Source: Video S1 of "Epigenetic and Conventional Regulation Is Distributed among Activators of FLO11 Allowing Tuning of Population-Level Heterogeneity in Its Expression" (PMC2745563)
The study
The authors use diploid budding yeast (Saccharomyces cerevisiae, Σ1278b background) to study how expression of FLO11, a cell-wall adhesin gene already known to be epigenetically regulated, is controlled in single cells. In the dual-reporter strain the coding sequence of one FLO11 copy is replaced by a YFP and that of the other by a CFP, so each colour reports one promoter copy.

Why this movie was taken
It is the example of the timelapse experiments, in which cells grow in a microfluidic chamber with constantly replenished medium. Single panel: bright field with false-colour fluorescence, red = CFP, green = YFP; where both are present the overlay looks yellow. The fluorescent proteins are long-lived, so fluorescence lags behind promoter state. The medium is probably rich medium with 1% ethanol and 2% glycerol, as in the paper's timelapse analysis; the caption does not state it. One frame every 15 min, 20 h in total. No scale given. The paper does not identify the vertical line.

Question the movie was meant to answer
Does expression from each FLO11 copy change over time in single cells and their descendants, and how do the two copies compare within a cell?

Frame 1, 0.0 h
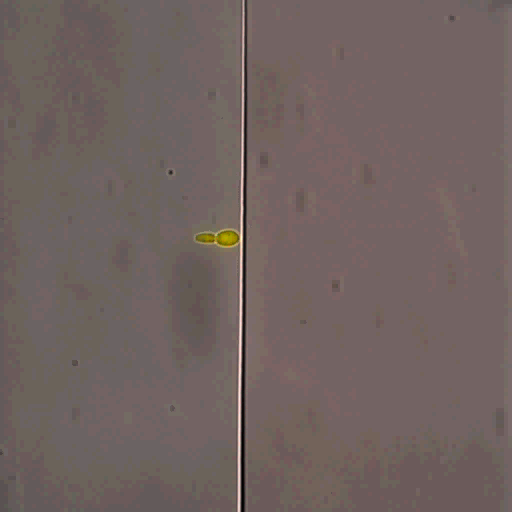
The founder of this lineage is a diploid budding yeast cell carrying a large, elongated bud, and both compartments hold CFP and YFP together, so both FLO11 promoters have been active in this cell or its recent ancestors. FLO11 normally encodes a cell-wall adhesin that lets Σ1278b cells stick to one another and to surfaces and form filaments. Here each copy's coding sequence is replaced by a reporter, so the cell reports promoter activity without making Flo11 from either locus.

FLO11 is known from earlier work to be epigenetically regulated: genetically identical cells can hold the promoter silenced or active and pass that state to their daughters. Two copies share one nucleus and the same trans-acting factors, so if they diverge within a cell, the cause must act locally on each copy, probably in its chromatin; if they switch together, shared regulators would be the simpler explanation.

The bud's fluorescence probably includes protein received from the mother through the shared cytoplasm, so it does not yet show that the bud's own promoters are active. Because the reporters are stable, a promoter that shuts off will reveal itself mainly as growth and division dilute its protein over several generations, whereas activation should appear sooner, as new signal in a dim cell.

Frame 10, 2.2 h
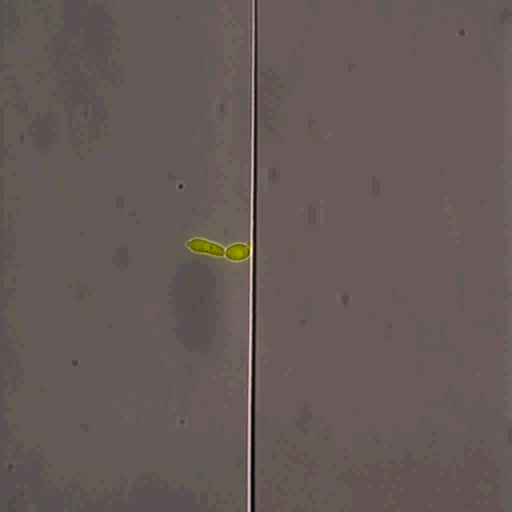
The bud has grown by polarized extension into a daughter longer than its mother, and the pair has probably now divided. It lengthens by more than half while the mother hardly changes size, as expected when actin-guided secretion sends new membrane and wall material into the bud. By 2.0 h the two bodies are angled at a sharply pinched neck, suggesting that a septum separates them though they remain attached.

At 2.2 h a small nub appears at the daughter's far tip and another at the mother's end by the vertical line, probably new buds. In filamentous Σ1278b diploids, long daughters often bud from the pole opposite their birth site at about the same time as their mothers; this pair fits that pattern.

Both cells still carry CFP and YFP together, with no divergence between copies. The daughter stays bright despite its growth, so continued synthesis is likely, but inherited protein could still account for much of its signal.

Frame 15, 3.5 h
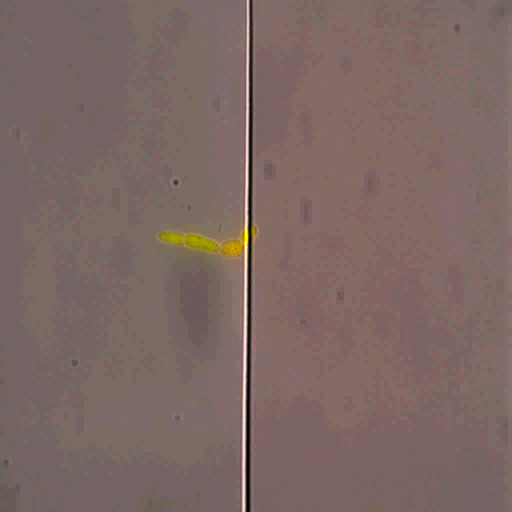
Both nubs were buds: mother and daughter have each carried a bud through polarized growth nearly in step. The daughter's bud, at the pole opposite its birth site, becomes a long body almost matching its parent, extending the chain end to end. The mother's bud grows across the vertical line, so the line does not block growth. Neither bud has clearly divided from its parent.

The mother's reporter balance also begins to shift. From about 3.2 h she becomes CFP-rich compared with the daughter and her bud, because her YFP drops: it goes from about 1.2 times the daughter's to about equal by 3.5 h, while her CFP holds near 1.2 times. Because the mother is hardly growing and passing cytoplasm into her bud should not change the ratio of stable proteins, this means unequal synthesis from the two promoter copies, probably a weakening YFP copy beside a CFP copy that still keeps pace. This is provisional: the mother's own bud looks less CFP-rich despite presumably sharing cytoplasm, and the whole field's overlay balance drifts too.

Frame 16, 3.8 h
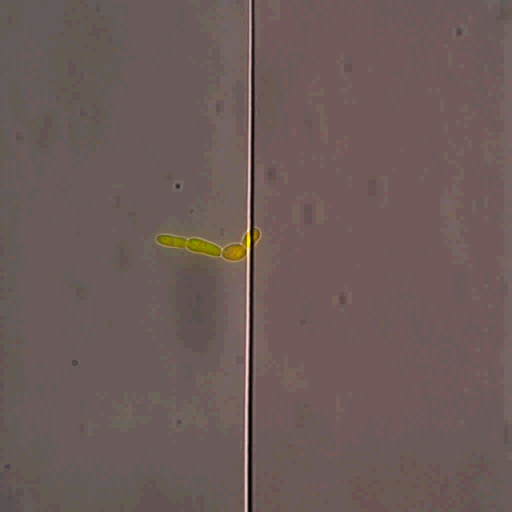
Both buds are still enlarging while their parents barely change, so growth remains directed into the new cells. The daughter's bud lengthens slightly, and the mother's bud pushes further past the line and fills out. The constrictions look sharper mainly because focus has improved, so they do not show that either bud has divided.

The mother keeps her higher CFP-to-YFP balance beside a more YFP-rich daughter. This contrast between touching cells in one frame is hard to blame on drift of the whole overlay, which slightly strengthens the case for unequal output from her two promoter copies. Her bud, where it emerges beyond the line, now looks closer to her balance than to the daughter's, as expected if the two share cytoplasm; this eases the earlier objection, though the line and the redder background there make its ratio unreliable. All the cells still contain both reporters, so neither copy can be called silent. The overall dimming accompanies the focus and background change and is not evidence of promoter shutoff.

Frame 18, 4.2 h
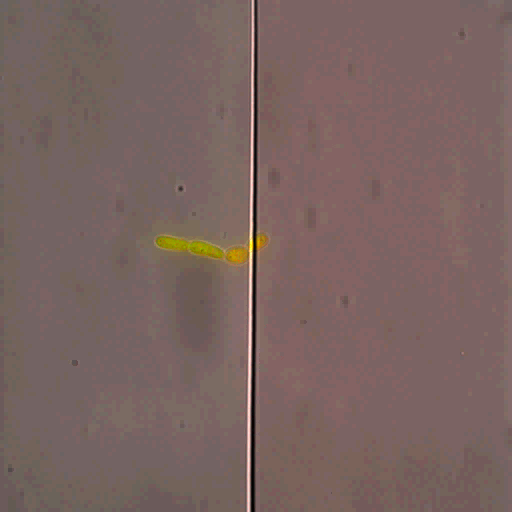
The two family branches are keeping distinct reporter balances while their buds finish growing. The mother and her bud form a relatively CFP-rich pair, and the daughter and her bud a YFP-rich pair. That is the pattern expected if each bud is filled with its own parent's cytoplasm and the two branches no longer exchange protein. The contrast holds as the overlay darkens at 4.0 h and brightens again by 4.2 h, so exposure or focus alone is an unlikely cause, though the uneven background beyond the line still makes the mother's bud less certain.

The mother's bud lengthens further past the line and the daughter's bud elongates slightly, while both parents hold their size. This growth enlarges the volume that each parent's reporters must fill. Compared with the daughter in the same frames, the mother still holds about 1.2 times the CFP, but her YFP has slipped to about 0.9 times. Her shift is therefore best explained by a weakened YFP copy whose protein is being diluted into the bud while CFP synthesis continues. Every cell still holds both proteins, and no bud has visibly separated.

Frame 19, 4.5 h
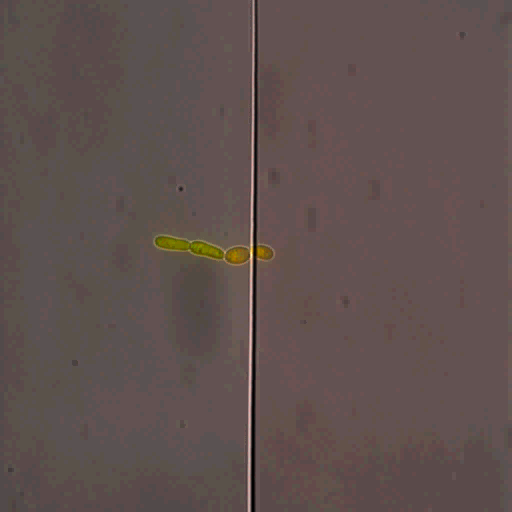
The mother's bud has probably finished dividing from her: within 15 minutes it swings by tens of degrees, from pointing obliquely away to lying nearly in line with her. Growth cannot turn a whole walled cell that fast, so it must have pivoted at the neck. A continuous bud neck is fairly stiff, whereas after cytokinesis and septum formation two cells are joined only by remaining wall and can hinge, pushed by growth or medium flow. The line hides the neck, so flexing before division remains possible. The two stay end to end. The daughter and her bud keep their alignment and give no comparable sign.

If they have divided, the mother's bud now depends on its own promoters, though inherited stable protein will mask this for a while. For now it matches her CFP-rich balance, and the YFP-rich branch is unchanged. The background is now more even across the line, making the bud's match more trustworthy. The general dimming again follows the whole overlay.

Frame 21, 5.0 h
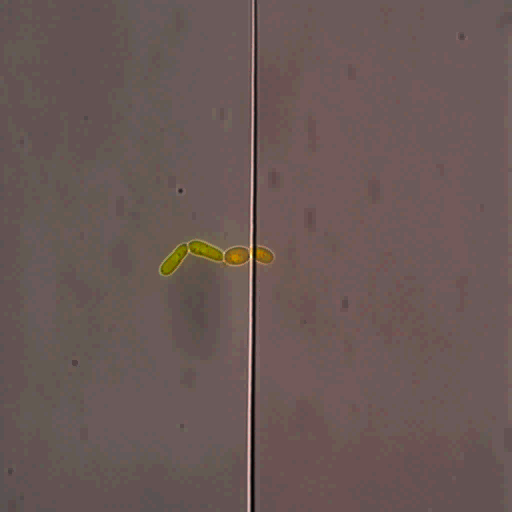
The daughter's bud has now very probably divided from her, about 15 minutes after the mother's bud gave the same sign, so the two branches finish their cycles almost together. Between 4.5 and 4.8 h this bud swings by roughly 60 degrees at its neck without changing length, then holds the new angle to 5.0 h. Such a quick, sharp fold at an unobscured neck implies a completed septum acting as a hinge. The new cell stays attached, as expected if the wall between them is not fully digested; Flo11 itself cannot be holding them here. The push could be stored strain, flow or both.

The lineage is thus probably four cells, each relying on its own two promoters. Cell size is nearly constant, as expected between division and the next budding. A faint speck where mother meets daughter at 5.0 h might be a new bud, but is too small to call. The CFP-rich and YFP-rich pairs keep their contrast, which inherited stable protein alone could sustain for now.

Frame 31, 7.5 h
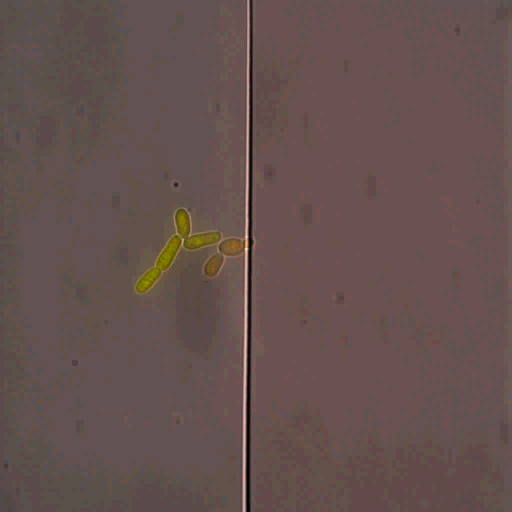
All four cells start a new cycle, confirming their earlier divisions, and the mother's branch now loses both reporters. Mother, daughter and the mother's first bud each carry a bud by 5.5 h, so the faint speck at 5.0 h was probably the mother's; the daughter's bud follows at 5.8 h. This puts the cycle near three hours.

The daughter's branch stays bright while its new buds fill, and in her first-born CFP keeps pace with YFP, so both copies are very probably still being transcribed there. Beside it, the mother's YFP falls further, to about 0.6 times the daughter's by 6.5 h. Her CFP, about 1.2 times the daughter's until almost 5 h, now drops too, to about 0.9 times by 6.0 h. Her CFP output thus seems to have weakened roughly two hours after her YFP output, with growth diluting what remains. Dilution makes this gradual, and neither copy is yet demonstrably off.

Between 7.0 and 7.2 h, the mother's first bud and its own bud vanish from beyond the line, probably detached and carried off by flow. By 7.5 h the daughter has swung relative to the mother. A small body where the lost cell joined the mother may be her next bud.

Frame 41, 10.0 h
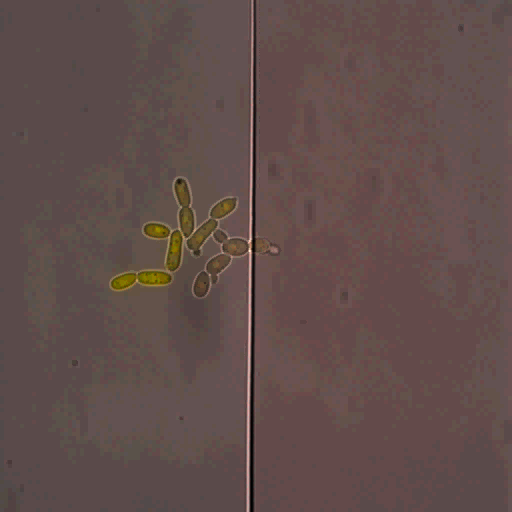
The YFP-rich branch now splits in its turn: the daughter and her younger offspring fade, while her first-born and its descendants stay bright. All grew similarly, each adding a bud by about 8.8 h, so dilution alone cannot separate them. The bright cells hold both CFP and YFP, nearly undiminished through two rounds of budding, so they are very probably still synthesizing both reporters; in the daughter both fall together, so she and her younger offspring have probably lowered output from both FLO11 promoters since sharing an ancestor. The difference shows between neighbours in the same frame despite the darker overlay.

The mother's branch continues toward background, as expected if both promoters have weakened and both reporters are being diluted. Stable protein hides when each copy actually changed.

The body at the line was indeed the mother's bud. New small buds at 10.0 h, mostly on dim cells, show that fading cells remain healthy and cycling, in roughly 2–2.5 h.

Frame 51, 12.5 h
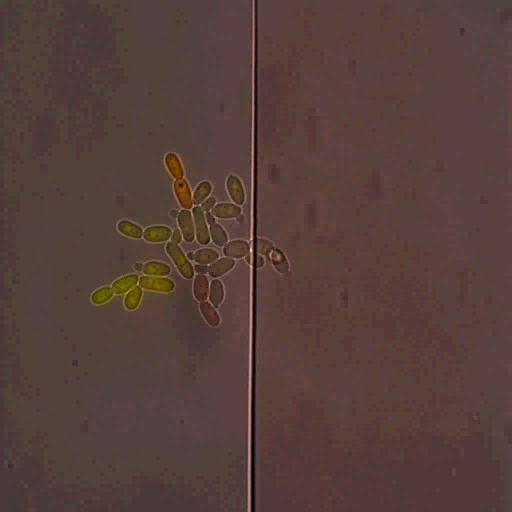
Individual cells are now switching on the CFP copy alone, the clearest evidence yet that the two FLO11 copies act independently. The fading cell at the outer end of the daughter's branch gains CFP from about 10.8 h and is strongly CFP-rich by 11.7 h, while its YFP stays low and the relative it touches stays dim. Growth can only dilute stable protein, so this rise requires new synthesis; maturation time means the promoter probably opened somewhat earlier. From about 12.2 h its YFP climbs too, from about 0.4 to 0.7 times that of a YFP-rich cell in the same frames, so its YFP copy has probably opened about 1.5 h after CFP. Its bud shows the same pattern, at least partly through shared cytoplasm.

A second, weaker CFP activation appears by 12.0 h in the nearly dark end cell of the mother's branch and its bud. With little residual YFP, they look almost purely CFP-positive. Two separate events suggest sporadic local switching, probably in chromatin.

The brightest cells of the YFP-rich branch keep CFP nearly in step with YFP through 12.2 h, so neither copy there can yet be called silent; only their newest tip cell leans toward YFP by 12.5 h. Their first-born ancestor and one sub-branch dull by 12.5 h. Budding continues in every state.

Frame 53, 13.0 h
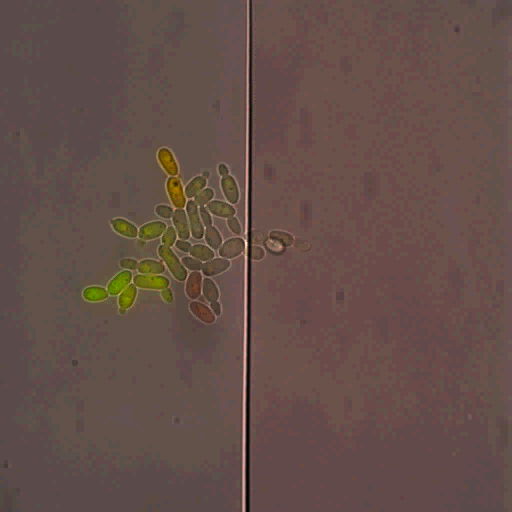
The brightest pair at the far end of the YFP-rich branch now swings toward YFP. By 13.0 h it outshines the touching sister cells that share its recent ancestry, and its CFP falls from about 0.8–0.9 of its YFP to about 0.65, a larger change than in the nearest sister. Dilution cannot change the ratio of two stable proteins, so the YFP copy is very probably still being transcribed while CFP output no longer matches it. The sisters and their first-born ancestor are duller, so promoter output appears to differ even between these close relatives.

The CFP-activated cell in the daughter's branch and its bud shift further from CFP-rich toward a mixture of both reporters by 13.0 h. The overlay's CFP balance also weakens here, but their YFP keeps rising, as expected if the YFP copy opened after the CFP copy. The CFP-positive pair in the mother's branch stays dim and CFP-rich, without obvious YFP. Its younger cell swings at the neck, suggesting division.

New buds appear or enlarge on bright and dim cells alike, including beyond the line, so reporter state does not visibly determine whether a cell cycles.

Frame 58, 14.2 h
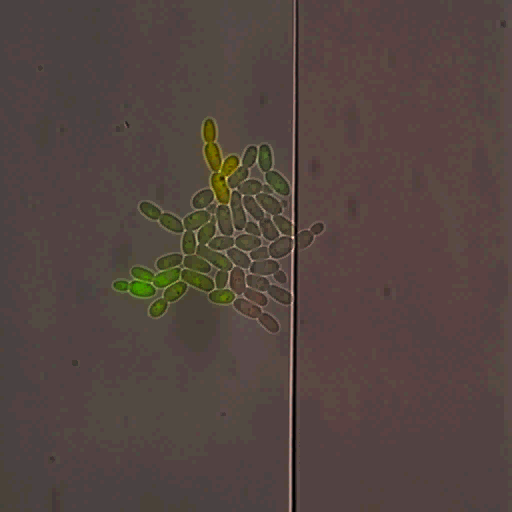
A previously near-silent cell at the colony edge beside the line switches on its YFP copy alone. From about 13.8 h it and its attached daughter gain YFP, and by 14.2 h both stand out from dull relatives with no obvious CFP. With the earlier CFP-only events, this means either copy can open without the other under shared regulators, which supports local, probably chromatin-based control.

The CFP-activated pair in the daughter's branch now holds a nearly steady mixture of both reporters from 13.0 to 14.0 h while both cells make buds carrying it. Keeping both signals up against that growth means both copies are very probably being transcribed.

The CFP-positive pair in the mother's branch keeps most of its CFP to 14.0 h although two new buds fill, so some CFP synthesis probably continues. Its apparent fading at 14.2 h coincides with a loss of CFP signal across the whole overlay, so it is not evidence of shutoff. In the YFP-rich branch, the tip cell stays brightest while inner relatives dilute. Several cells beyond the line vanish by 13.2 h, probably washed away.

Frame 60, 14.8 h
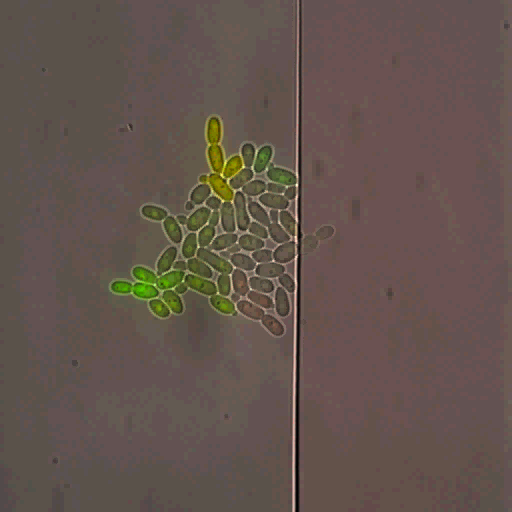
The open promoter states are now being carried through growth and a fresh round of budding. The YFP-rich tip cell's small bud extends to nearly adult length and remains vivid while its parent stays bright, so synthesis very probably keeps pace with the added volume. A touching sister also gains YFP relative to the dull pair just below it, possibly through renewed promoter activity, though the overlay brightens overall.

The cells with both reporters keep their even mixture, and the basal one starts another bud by 14.8 h. The YFP-only pair by the line holds its signal and still lacks obvious CFP, consistent with a promoter that has stayed open. The CFP-positive group keeps a faint tint as its end cell enlarges, so its CFP is at most slowly diluted and its output has not clearly stopped.

The dull pair below the tip folds sharply at its neck, as expected after division. New buds also emerge on dim cells, so the cycle continues across reporter states.

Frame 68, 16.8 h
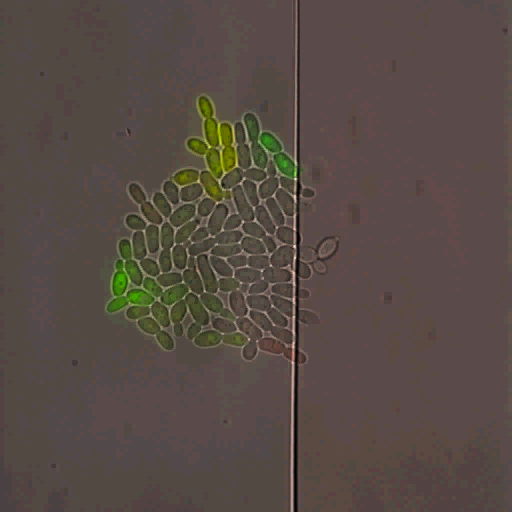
A mother and daughter that shared the same activated promoter are now diverging. The two YFP-only cells by the line each make a bud by 15.5 h and look alike until then. From about 15.8 h the line-side mother brightens, and by 16.8 h she and her bud are roughly three times as bright as her daughter despite the added volume, so their YFP copy is very probably still being transcribed. The daughter, with her own bud, has lost about half her signal, as expected if output fell and growth diluted the protein. An open state can therefore be passed on or soon lost.

Most of the CFP-positive group fades to near background by 16.0 h, but its outermost pair is clearly CFP-rich by 16.8 h, probably from renewed CFP transcription. A pair on the opposite edge turns faintly CFP-like only in this last frame, so it needs confirmation.

The cells with both reporters roughly double in number and keep both proteins. The YFP-rich tip cell folds at its neck by 15.8 h, as after division, and stays vivid. The packed interior dulls as growth dilutes its old reporter.

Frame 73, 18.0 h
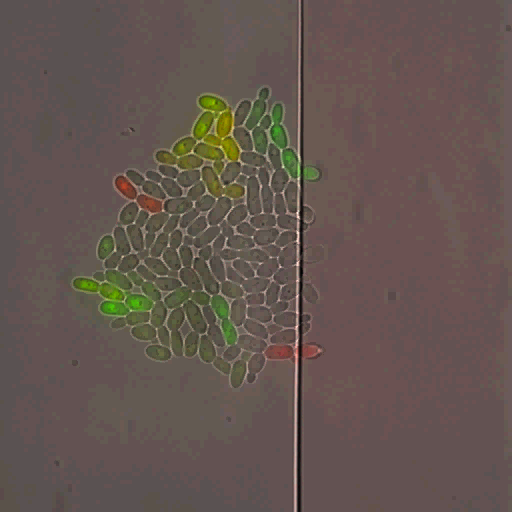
More promoter copies open during this interval while other cells sit beside them unchanged. The faintly CFP-tinted pair at the edge opposite the line, left unconfirmed earlier, brightens steadily and is strongly CFP-rich by 17.5 h. Its neighbours stay dull, so background drift cannot explain it. Both cells rise together, probably because the promoter opened before they divided, or because they still share cytoplasm.

In the packed interior, a dull cell gains YFP from about 17.0 h while extending a bud. By 18.0 h both are clearly YFP-positive without obvious CFP, so activation is not confined to the colony edge.

The YFP-rich tip cell and its new bud probably begin to open their CFP copy. From about 17.2 h their CFP rises from about a third to half of their YFP, while in the touching YFP-rich cells it stays near a third or less; drift would have shifted them all. The line-side YFP cell fills another bud. Among the cells with both reporters, the outer ones stay bright while several basal ones dull, suggesting that output is falling there. Most other cells keep budding while near silent.

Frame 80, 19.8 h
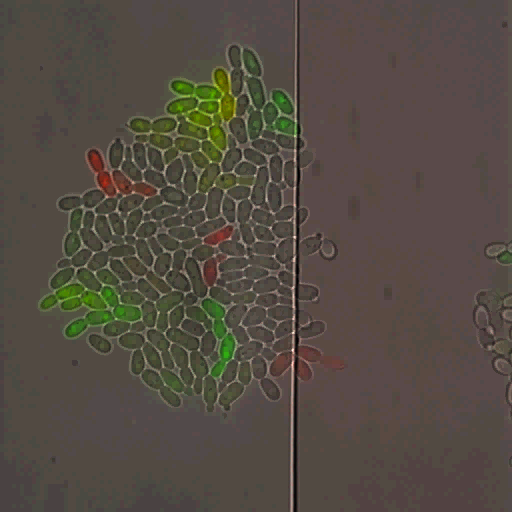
Another CFP copy opens deep in the colony. A near-silent cell and its attached partner, probably its bud, become CFP-positive from about 18.8 h and brighten to 19.5 h while their neighbours stay dull. They then part and pivot, as after division, and the lower cell is budding by 19.5 h. Their matched rise suggests that the promoter opened before division, or that its products crossed the open neck.

The YFP-rich tip cell and its bud now clearly carry added CFP: by 18.2 h it exceeds half of their YFP and is about twice that of touching YFP-rich cells, whose CFP keeps diluting. Their CFP copy has thus very probably opened long after the YFP copy was active.

Earlier activations persist through growth. The CFP-rich edge pair becomes four bodies, brightest at the outer end, and the interior YFP-positive pair adds buds and stays vivid, so both copies are very probably still transcribed there. Among the cells with both reporters, several outer ones turn YFP-rich by 19.8 h while a touching pair keeps more of its mixture; their CFP output has probably fallen.

The line-side YFP cell and her bud beyond the line disappear by 18.8 h, probably washed away, while another of her offspring stays bright beside the line. Most cells keep dividing while near silent.

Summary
Each diploid cell carries two FLO11 promoters in one nucleus, each driving its own stable reporter. Rising signal therefore marks new transcription, while shutoff appears slowly as growth dilutes old protein. The founder and its bud begin with both reporters (0 h). Four cells have probably formed by 5 h and keep budding, roughly every 2–3 h. The founder loses YFP from about 3.2 h and CFP only after about 5 h, and her branch fades by about 10 h. Part of the daughter's branch stays bright with both reporters, so related cells already differ in promoter output.

New activations then stand out against dim relatives. One cell gains CFP from about 10.8 h and probably YFP from about 12.2 h; a pair beside the line gains YFP alone from 13.8 h. Further CFP-only and YFP-only events follow between 16.8 and 19.5 h, including deep inside the colony, and a long-active YFP cell gains CFP from about 17.2 h. By 19.8 h most cells are nearly dark but still budding, among small clusters expressing YFP, CFP or both. Some clusters keep their state through divisions, while others dull.

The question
Yes: expression from each copy changes over time, and the two copies can change separately within one cell. CFP-only onset (10.8–11.7 h, 17.5 h, 18.8–19.5 h) and YFP-only onset (13.8–14.2 h, 17.0–18.0 h) show this best, because stable protein cannot rise without synthesis. Descendants often keep the state, though mother and daughter can diverge (15.8–16.8 h). Since both copies share one nucleus, local control at each copy fits well. Other work describes slow silencing and competing noncoding RNAs at the FLO11 promoter (PMC8617999), but the movie shows neither chromatin nor RNA. The answer is clear for independent activation and partial for silencing: the founder's reporters fall one after the other (3.2–6.0 h), but dilution hides when a copy shuts off, and the drifting overlay limits ratios. One lineage cannot give switching rates or exclude shared regulators.

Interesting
1. One cell opened CFP first and probably YFP about 1.5 h later (10.8–12.2 h), while a cell long active for YFP gained CFP late (17.2–18.2 h). Either copy can thus come second. This could be chance, or a shared regulator raising the odds for both copies. Confidence in the two orders is moderate to good, in any coupling low. Many tracked lineages could test whether one open copy makes the other likelier to open.

2. Reporter often rose together in a cell and its attached bud or sister (13.8, 17.5, 19.0 h). The promoter may open before division, perhaps at a particular cell-cycle stage, or the pair may simply share cytoplasm. The matched rises are fairly certain, the cause is not. A destabilized nuclear reporter with bud-neck and cell-cycle markers would help.

3. Cells stay joined in chains and pivot at their necks although neither locus makes Flo11. Incomplete septum digestion is probable, with chamber confinement contributing to packing; in other yeast strains, loss of ACE2 prevents mother–daughter separation (PMC4309424). Confidence is moderate. Chitinase treatment, or altering ACE2 or CTS1, would test it.

